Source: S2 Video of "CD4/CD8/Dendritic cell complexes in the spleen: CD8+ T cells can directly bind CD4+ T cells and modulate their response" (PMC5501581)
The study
The authors use intravital two-photon microscopy of the intact spleen in anaesthetised mice to examine the early behaviour of naive male-antigen-specific CD4+ and CD8+ T cells and of the dendritic cells (DCs) presenting that antigen. Sub-lethally irradiated Rag2-/- female mice received GFP+ Rag2-/- bone marrow (male donors supply the antigen), then about 3.5 days later TCR-transgenic T cells.

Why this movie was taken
It is part of the basic description of how individual cell types move, here the antigen-positive antigen-presenting cells (Ag+ APCs). Green: GFP+ Ag+ APCs; red: DsRed CD8+ T cells; blue: CellTrace Violet-labelled CD4+ T cells. White dots and lines are tracking overlays on APCs. In a companion movie the authors attribute small blue spots to cell debris. Single panel, spleen red pulp, 4–6 h after T cell transfer according to the caption; z-stacks collapsed to a maximum projection, one per minute, printed clock 0 to 1 h 20 min. Scale bar 20 µm.

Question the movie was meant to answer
Do individual antigen-bearing APCs move in the spleen red pulp, and if so, with what pattern and speed over time?

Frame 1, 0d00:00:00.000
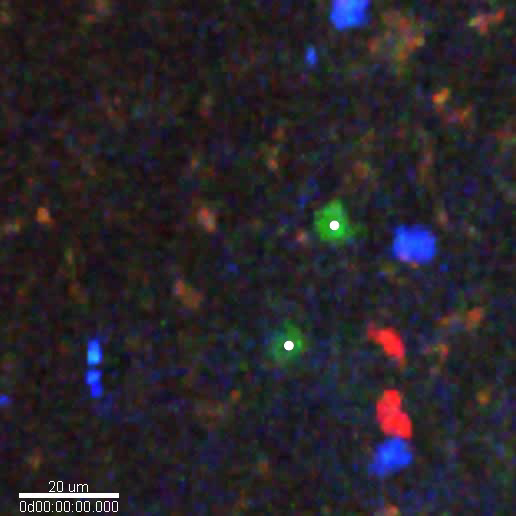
The splenic red pulp is a mesh of reticular cords and venous sinuses that filters blood and holds macrophages, dendritic cells and other myeloid cells. Lymphocytes arriving from blood pass through it, and many go on to the white pulp. Here GFP marks cells derived from male donor marrow, which carry the male antigen. Because the donors lack Rag2, these are not T or B cells, but GFP alone does not show which are dendritic cells or how much peptide–MHC they display. A T cell must touch such a cell to read its antigen, so encounter rates depend on how both partners move. The movie asks whether the APC sits as a fixed post or travels.

Hours after transfer, antigen-bearing cells are sparse: two tracked APCs lie about 25 µm apart, both compact, roughly 7–8 µm across and without obvious long dendrites, although thin processes could be too dim to see. No T cell clearly touches either one. CD4+ cells are mostly rounded, whereas one CD8+ cell is elongated and curved, a shape suggesting migration or confinement. Further CD8+ signal, perhaps two cells, abuts a CD4+ cell, but the projection cannot prove contact in depth. The smallest CellTrace Violet spots are probably debris. Motility cannot yet be judged.

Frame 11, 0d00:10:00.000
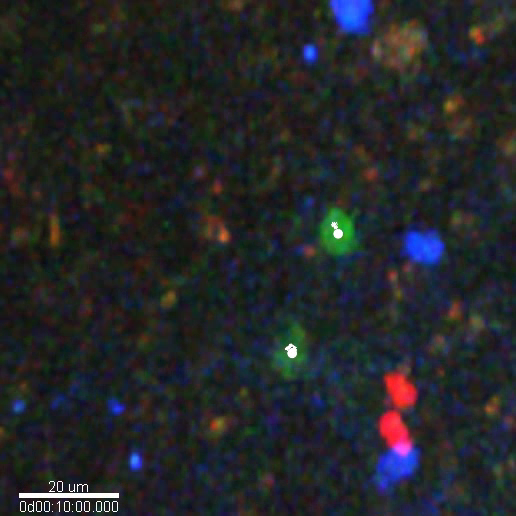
Both tracked antigen-bearing APCs hold their posts over these ten minutes. Each ends only about 2 µm from where it began, and the tracks stay knotted within the cell bodies. The two final shifts are nearly identical in size and direction, and the surrounding tissue moves the same way by nearly as much, so most of this is probably drift from breathing or heartbeat. Their outlines change modestly, perhaps because they probe locally while anchored to reticular cord cells or matrix, though adhesion is not labelled. A third GFP+ signal, brighter than either, appears at the border of the field at 1 min and is gone a minute later, as if carried by blood or briefly crossing the imaged depth, so not every GFP+ cell here need be so still.

The tissue does permit migration: the curved CD8+ cell moves about 7 µm in the first five minutes, rounds up against the second CD8+ cell, then stalls, and a narrow gap opens by ten minutes. That second cell, which now looks like one cell rather than two, stays beside its CD4+ neighbour with overlapping signal, so contact is possible but unproven. Small CellTrace Violet spots come and go, as debris carried by blood would. No T cell visibly engages either tracked APC.

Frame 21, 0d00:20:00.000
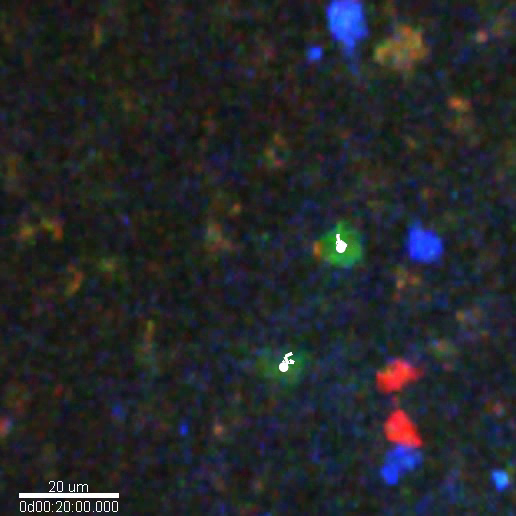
Both APCs remain resident, shifting locally rather than migrating. Each ends about 3 µm from its ten-minute position, roughly 0.3 µm/min net, with most of that shift in the first two to three minutes and small back-and-forth steps afterwards. A large multichannel-bright cell, probably an autofluorescent red-pulp macrophage, barely moves, so tissue drift looks a less complete explanation than I suggested, though the APCs' similar directions still allow local tissue motion. Their outlines keep changing, and the brighter APC briefly broadens to one side, consistent with probing by cortical actin from a fixed site.

The CD8+ cells are also confined but change shape more. The upper one elongates and moves about 3 µm away, widening the gap, which argues against a stable CD8–CD8 pairing. The lower one stays against its CD4+ neighbour; their overlapping signal shrinks to a thin rim and is lost in some minutes, but the edges never part by more than about 0.6 µm, so their association persists and any contact now looks like edge contact. Neither tracked APC gains a visible T-cell partner.

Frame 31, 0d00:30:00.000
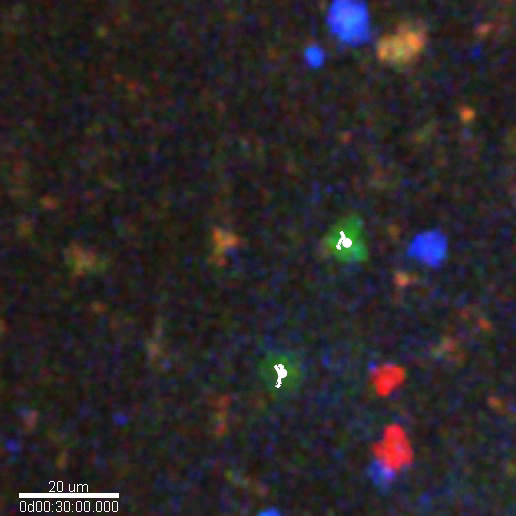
The dimmer APC makes the clearest independent movement so far, but it is an excursion rather than migration. From about 22 to 27 min it moves roughly 4 µm away from the brighter APC, more than half of it in the first minute, and lengthens along that path. It then pulls back over about two minutes, part of this shared with the tissue, and ends compact, only 1–2 µm from its start. The brighter APC shifts about 1 µm the opposite way and tissue drift over the outward phase is only about 1 µm, so drift, which I favoured at first, cannot explain this. The dimmer cell probably extends by actin protrusion and recoils because part of it stays anchored, though its faint edges make its centre less certain.

The two CD8+ cells touch or overlap at 22–23 min, when the upper one stretches toward the lower, then separate and shorten by 25 min, as in a brief collision. The lower CD8+ cell shifts over its CD4+ neighbour, so their edge contact deepens into broad overlap; stacking in depth remains possible. No T cell visibly reaches either APC.

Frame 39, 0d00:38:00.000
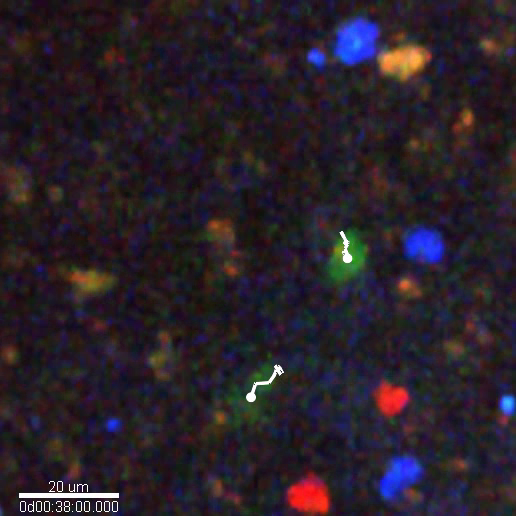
The dimmer APC now leaves its post, which shows that an antigen-bearing cell here can switch from local probing to travel. It jitters until about 34 min, then moves some 6–7 µm in four minutes (about 1.6 µm/min), mostly sideways away from its neighbour, and about 6 µm of this remains once tissue drift is removed. The brighter APC shifts only about 3 µm, in a direction several nearby cells share, so tissue drift could explain most of that. The dimmer cell also stretches and fades, suggesting crawling by actin protrusion and rear release, perhaps while sinking deeper, so its centre is less certain. My anchored-recoil idea now holds at most for the earlier excursion; the anchor, if real, was temporary.

The lower CD8+ cell overlaps its CD4+ neighbour broadly until about 33 min, narrows to an edge overlap by 35 min, then slides off and crawls roughly 11 µm between 35 and 37 min (about 5–6 µm/min), opening a gap of about 7 µm. It had stayed against that CD4+ cell for the whole movie until then, so their association was long but reversible. The upper CD8+ cell stays nearly confined, and no T cell visibly touches either APC.

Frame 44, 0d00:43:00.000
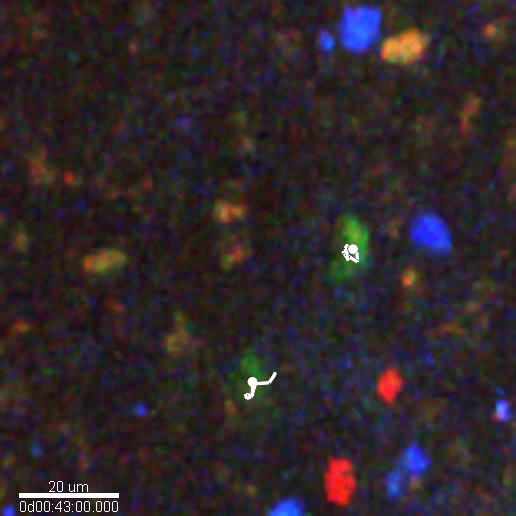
The dimmer APC pauses after its step, so its travel looks stop-and-go rather than sustained. It hardly advances until about 41 min, then shifts 2–3 µm; the upper CD8+ cell makes nearly the same shift, so that late motion is mainly tissue drift. The APCs stay about 33–34 µm apart, against about 29 µm just before the step and roughly 25 µm at the start, so the step was not undone. The dimmer cell also looks more compact, as expected if it retracted its protrusions, though a change in depth could look the same. The brighter APC stretches to about 13 µm but gains little ground beyond the drift, probably remodelling its cortex while still attached.

The lower CD8+ cell elongates, reverses by 41 min and crawls about 9 µm in three minutes back toward its CD4+ neighbour, stopping some 6 µm short. That could be random search or confinement by the cords. The CD4+ signal becomes two-lobed, either one constricted cell or two objects. No T cell visibly touches either APC.

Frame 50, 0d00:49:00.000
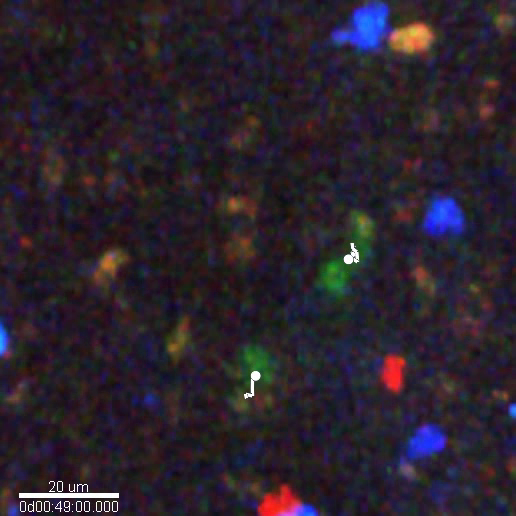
The brighter APC now reshapes strongly without migrating as a unit. From about 45 min its GFP signal stretches toward the dimmer APC, and by 49 min it forms two lobes about 10 µm apart with a faint bridge. The leading lobe advances against the drift shared by neighbours, so it probably reflects active actin protrusion, while the rear may still be held. The rear lobe is also bright in the DsRed channel, so it could instead be an autofluorescent cell that the APC is sliding off. The tracked centre, lying between the lobes, shifts only about 2 µm and understates this movement. The dimmer APC remains paused, moving no more than drift.

The lower CD8+ cell spreads into lobes until 46 min, then elongates and crawls about 10 µm in two minutes, away from its former CD4+ neighbour, and overlaps a different CD4+ cell. Their contact is unproven. The two-lobed CD4+ signal resolves into one elongated, then compact body, favouring a single constricted cell. No T cell visibly touches either APC.

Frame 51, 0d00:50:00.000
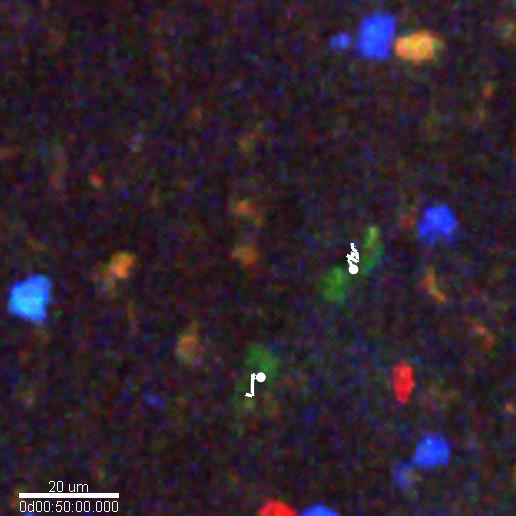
A CD4+ T cell crosses the red pulp while both APCs hold still, which shows how differently the two partners move. The cell enters from beyond the imaged region and covers roughly 8-10 µm or more in this minute, against the drift in at least one direction. That fits active crawling, though transport in blood cannot be excluded from one step.

Most neighbours shift together by about 2 µm, so tissue drift accounts for the brighter APC's similar tracked step, and the dimmer APC moves no more than that. The brighter APC keeps two lobes about 10 µm apart. Its rear lobe is now longer and more purely GFP-positive, which weakens my suggestion of an autofluorescent cell; one stretched APC or two adjacent ones fits better. Another CD4+ cell draws nearer that lobe, but a gap of about 7 µm remains.

The lower CD8+ cell and its new CD4+ neighbour separate at the field's edge, so their overlap was brief.

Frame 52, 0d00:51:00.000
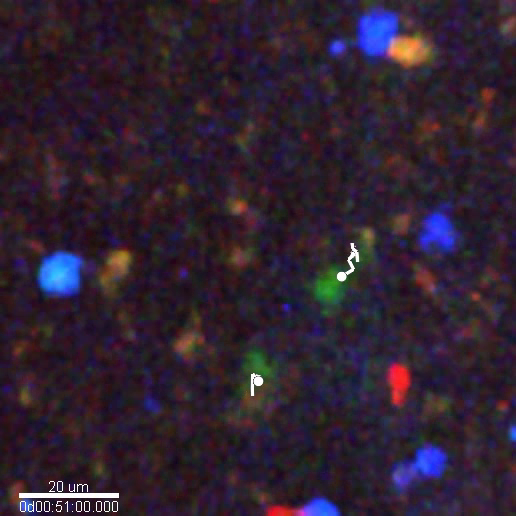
The brighter APC now appears to draw in its rear, turning the two-lobed stretch into a small step. Its GFP signal gathers into one compact lobe while the rear lobe dims to a faint, mixed-channel spot. The tracked centre jumps nearly 3 µm; the leading lobe itself advances about 2 µm, against tissue drift of only about 0.5 µm, so the jump combines real front advance with redistribution of signal from rear to front. Continued protrusion with rear release and actomyosin contraction would explain this, though the rear could also have sunk out of depth. The remaining spot revives my idea of an autofluorescent neighbour that the APC is sliding off. The dimmer APC stays paused.

The newly arrived CD4+ cell covers another 7–8 µm, far more than the drift. Two successive steps at this speed favour crawling over free transport in blood, which would probably carry it out of view within a minute. No T cell visibly touches either APC. The lower CD8+ cell again abuts its CD4+ neighbour, so I was premature in calling their encounter brief.

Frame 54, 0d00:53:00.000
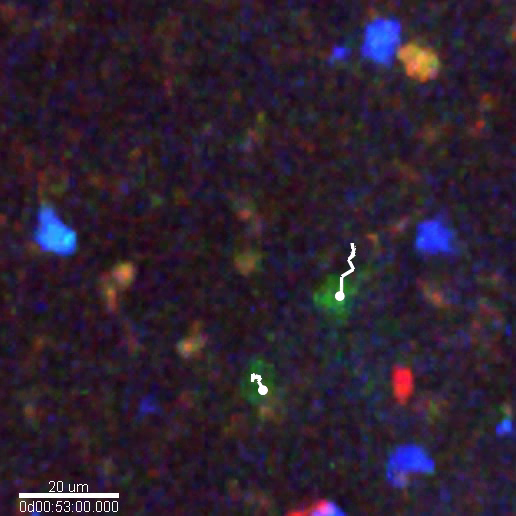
The brighter APC completes its step and settles, so it too can relocate in stop-and-go fashion. Its tracked centre moves nearly 4 µm, but the GFP body shifts only about 2 µm, similar to several neighbours. The rest is the tracked centre catching up as trailing GFP signal disappears. The gap between the APCs, which shared drift cannot alter, is now about 24 µm, against 33–34 µm at 43 min. The stretch I described as not migrating as a unit has therefore ended in net displacement, probably by leading protrusion and then rear release. The mixed-channel spot stays behind, favouring a separate autofluorescent structure. The dimmer APC moves no more than drift.

The recently arrived CD4+ cell slows to about 4–5 µm/min, rounds up, then turns and lengthens, which suits crawling better than blood transport. The lower CD8+ cell now overlaps its CD4+ neighbour, so their association persists, though contact in depth is unproven. No T cell visibly touches either APC.

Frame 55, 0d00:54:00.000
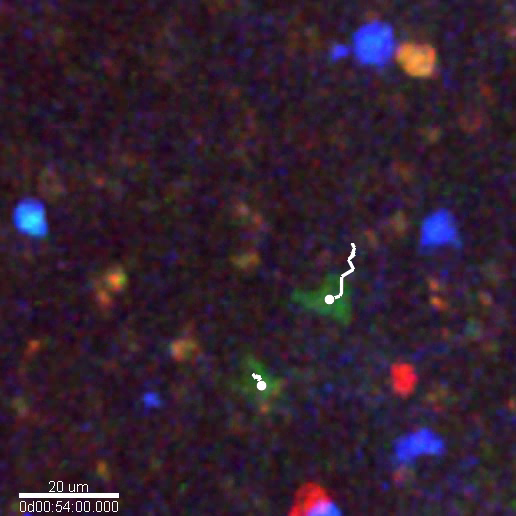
The brighter APC has not settled, as I said at 53 min. It immediately begins reshaping again, spreading into a three-pointed form with a tapered process reaching about 4 µm farther sideways, roughly perpendicular to its last step. Its opposite flank barely moves, so the roughly 2 µm shift of its tracked centre mostly reflects new protrusion rather than whole-body travel. Neighbours drift only about 1 µm or less, so the extension is probably actin-driven, perhaps testing a new direction while the rest stays attached. The dimmer APC also lengthens and shows sharper GFP edges, but its centre moves only with the drift. Better focus could exaggerate the sharpness of both cells.

A CD4+ cell, probably the recent arrival, crawls nearly 6 µm away from both APCs and rounds up, again outpacing them. The lower CD8+ cell keeps overlapping its CD4+ neighbour as more of it enters view. No T cell visibly touches either APC.

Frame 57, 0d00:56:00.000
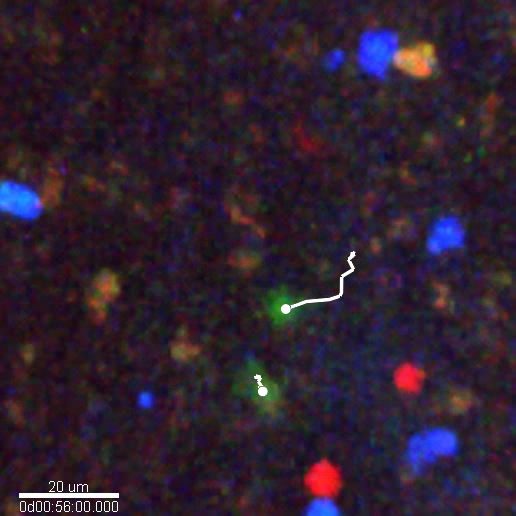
The brighter APC now crawls as a whole cell, completing a full protrude-then-retract cycle in two minutes. The sideways process seen at 54 min becomes its front: by 55 min the tip has advanced about 6–7 µm and the cell is stretched to roughly 17 µm. By 56 min the front holds while the rear is drawn in by about 8 µm, leaving a compact, rounded body. Actin-driven protrusion followed by rear release and actomyosin contraction would give this order. The tracked centre covers about 9 µm (4–5 µm/min), while the tissue drifts only about 1 µm, across its path. So the 54 min extension was more than probing, and an APC can briefly match the recent T-cell speeds.

The dimmer APC moves no more than drift, so the gap between the APCs closes to about 17 µm. The lower CD8+ cell rounds up and loses its overlap with its CD4+ neighbour but still abuts it. No T cell clearly touches either APC.

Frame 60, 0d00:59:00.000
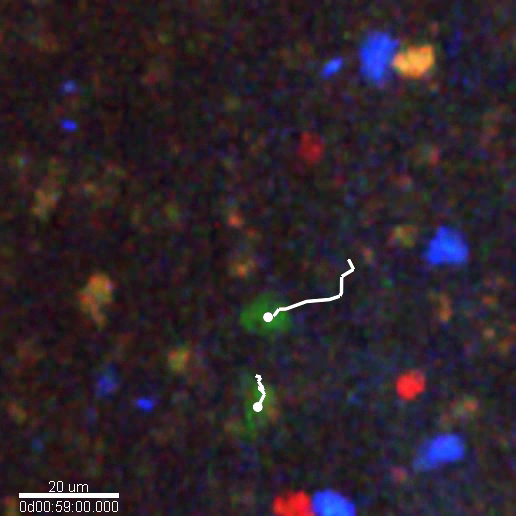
The brighter APC's burst has given way to a slow creep, supporting stop-and-go crawling. Its tracked centre keeps the same heading at about 1.3 µm/min, against 4–5 µm/min before. Neighbours shift only 1–2 µm in three minutes, so drift explains only part of its nearly 4 µm. Its GFP body also broadens from about 8 to 10 µm across, probably re-spreading after rear retraction, though better focus could contribute.

The dimmer APC leaves its pause, moving about 3.4 µm, fastest between 57 and 58 min, and lengthening along that direction. Some of this exceeds drift, but its faint edges leave the centre uncertain. The APCs stop converging and now lie about 18 µm apart, so their approach was probably not sustained attraction.

The lower CD8+ cell slides partly around its CD4+ neighbour while staying against it, ending side by side; contact in depth remains unproven. Another CD4+ cell retreats about 7 µm in one minute and exits. No T cell visibly touches either APC.

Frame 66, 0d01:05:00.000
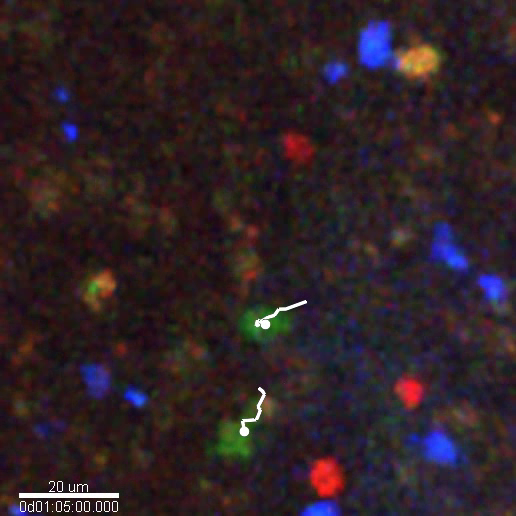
The two APCs have swapped roles: the dimmer one crawls while the brighter one pauses, so each appears to stop and go on its own schedule. The dimmer APC's GFP signal gathers into a lobe farther from its neighbour, then its trailing signal fades, leaving a compact body about 8 µm from its earlier centre. Its tracked centre moves only 5–6 µm, lagging behind while mixed-channel signal persists at the rear. Forward protrusion then rear release fits, though that rear signal may be an autofluorescent neighbour. The brighter APC shifts under 2 µm, close to local drift, and the tracked gap widens to about 22 µm, further weakening mutual attraction.

A CD4+ cell sends out a thin process by 61 min and becomes two bodies about 12 µm apart, faintly bridged at 64 min. It is probably squeezing through a constriction, though a second cell could have emerged from depth.

The lower CD8+ cell overlaps its CD4+ neighbour at the field's edge at 61–62 min. Probably the same cell then crawls back about 6 µm, leaving any contact unstable. No T cell visibly touches either APC.

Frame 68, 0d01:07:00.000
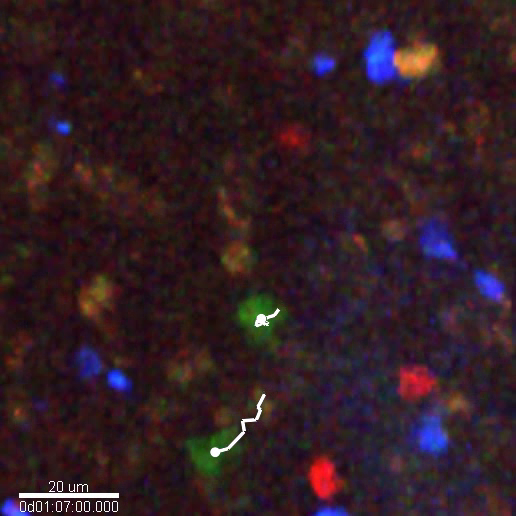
The dimmer APC keeps crawling and speeds up, so its run is outlasting the single step I described. Its tracked centre covers about 5 µm in the first minute and nearly 3 µm in the second, away from its neighbour. Some of that is the tracked centre catching up, because the GFP body itself advances about 4–5 µm. Most neighbours drift 1–2.5 µm roughly across or against this heading, so the cell is moving actively. It stretches obliquely at 66 min, then broadens into an angular body with a tapered rear, as expected if actin drives a wide front while the rear is drawn in. The mixed-channel signal stays behind, favouring a separate autofluorescent structure.

The brighter APC only rounds up and shifts within drift, so the gap widens from about 22 to 28 µm, again supporting independent stop-and-go timing.

The paired CD4+ bodies both persist, now about 13 µm apart, which makes two cells likelier than one squeezing through. Another CD4+ cell remains against the bright autofluorescent cell, as it has with little or no gap since about 50 min, so this is a lasting association rather than a new one, though contact in depth is unproven.

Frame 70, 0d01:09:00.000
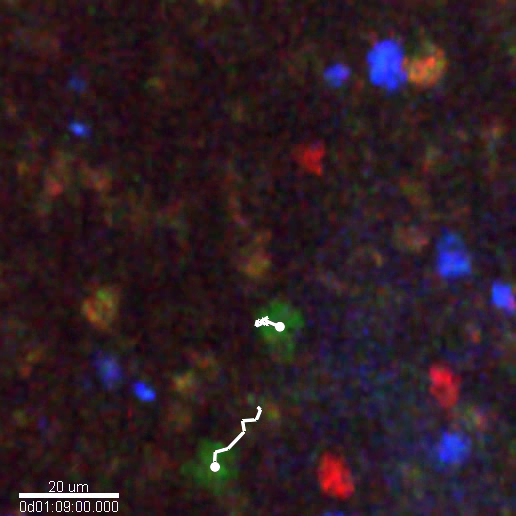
The dimmer APC keeps making headway against its surroundings, so its run continues at a slower pace. Most neighbours drift together by about 3-4 µm, and the brighter APC's nearly 4 µm track follows that drift closely, so it is still paused. The dimmer cell does not share the sideways part of the drift: it moves about 3 µm on a different course, and the gap widens from about 28 to 31 µm. Relative to the tissue, it therefore advances roughly 1.5 µm/min away from its neighbour. It rounds up by 68 min, then spreads with irregular edges by 69 min, probably drawing in its rear before protruding again, though its weak GFP signal limits this reading.

The CD8+ cell beside a CD4+ neighbour becomes angular and comes within 1–2 µm of it at 68 min, then lengthens with the gap reopened to nearly 4 µm, an approach without contact. The faint signal bridging them at 68 min may be a process, but a mixed-channel, probably autofluorescent structure already lies between them. The CD4+ cell against the autofluorescent cell overlaps it at 68 min and stays adjacent. No T cell visibly touches either APC.

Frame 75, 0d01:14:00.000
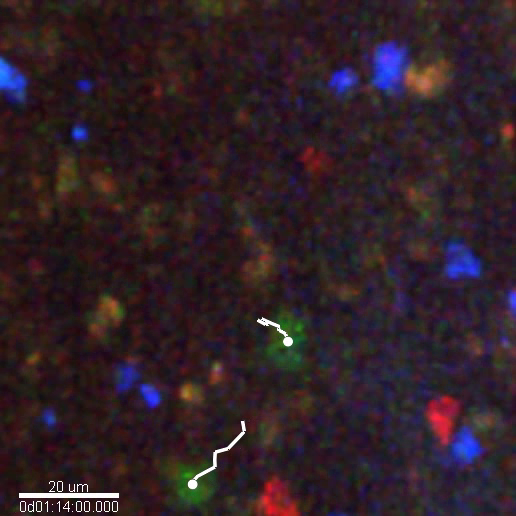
The dimmer APC ends its run: it moves about 4 µm in the first minute, 1 µm in the next, then almost nothing, and rounds up. Against neighbours drifting about 1–2 µm the other way sideways, this is a real final step and stop, probably as protrusion ceases and the rear is drawn in. The brighter APC creeps about 3 µm, nearly half of it in the last minute as its GFP signal becomes diffuse, so a shifted centre or local drift could explain much of it. The gap reaches about 34 µm, again without attraction.

An untracked third GFP+ cell shows partly at the field's edge from 70 to 73 min. A CD8+ cell points a short process at it at 70 min, about 1 µm away, the closest approach of a T cell to a GFP+ cell so far; contact is unproven because most of that GFP+ cell lies out of view. The gap opens to about 3 µm by 71–72 min as the CD8+ cell slips partly out of view, so any encounter was brief. It then crawls about 8 µm or more between 72 and 74 min toward the dimmer APC, stopping roughly 9 µm short.

The other CD8+ cell reaches its CD4+ neighbour by 70 min and stays abutting or overlapping it, ending with a tapered process against it, so its earlier approach led to a lasting association. A CD4+ cell enters within one minute. No T cell visibly touches either tracked APC.

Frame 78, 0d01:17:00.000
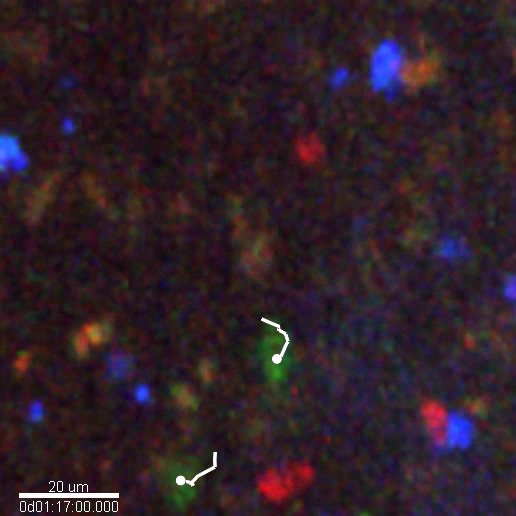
The APCs swap roles again: the brighter one now crawls while the dimmer one rests. The brighter APC's tracked centre moves about 4 µm, mostly between 75 and 76 min, and along one axis it goes against the roughly 2 µm shift of most neighbours. Its GFP body narrows and lengthens; the rear is lost over a greater distance than the front gains, consistent with rear retraction. The dimmer APC moves no more than drift, supporting its stop, though its GFP signal fades. The gap narrows from about 34 to 31 µm.

The CD8+ cell that had neared the dimmer APC does not continue toward it. It lengthens away and the gap grows to about 12 µm, so its approach was probably random search. The other CD8+ cell broadens its overlap with its CD4+ neighbour, a persistent association since 70 min, though contact in depth is unproven. A CD4+ cell makes two steps of about 8–9 µm, separated by a one-minute pause, far outpacing the APCs. No T cell visibly touches either APC.

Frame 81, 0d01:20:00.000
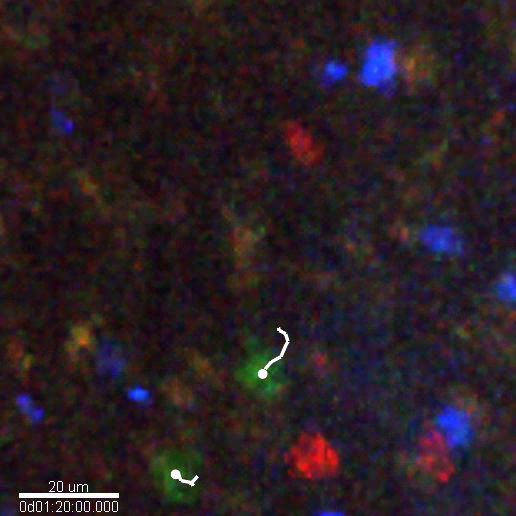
The brighter APC keeps crawling as the recording ends, while the dimmer one rests, another case of the two moving on separate schedules. The brighter APC covers about 4 µm in three minutes, fastest between 78 and 79 min, partly against the 1–2 µm shift of most neighbours. Its GFP body widens from about 7 to 10 µm, probably as the front spreads by actin protrusion after the rear retraction at 76 min. The dimmer APC moves only with drift, and the gap narrows to about 27 µm.

One CD8+ cell rounds up and crawls about 7 µm away from the dimmer APC, halving its distance from the brighter one to 8–9 µm, which could be chance. The other slides along its CD4+ neighbour's flank without clearly detaching, though depth remains uncertain.

Across the movie, these two APCs do move, but intermittently: long pauses, local reshaping and brief runs of about 1–5 µm/min, with no clear T-cell contact.

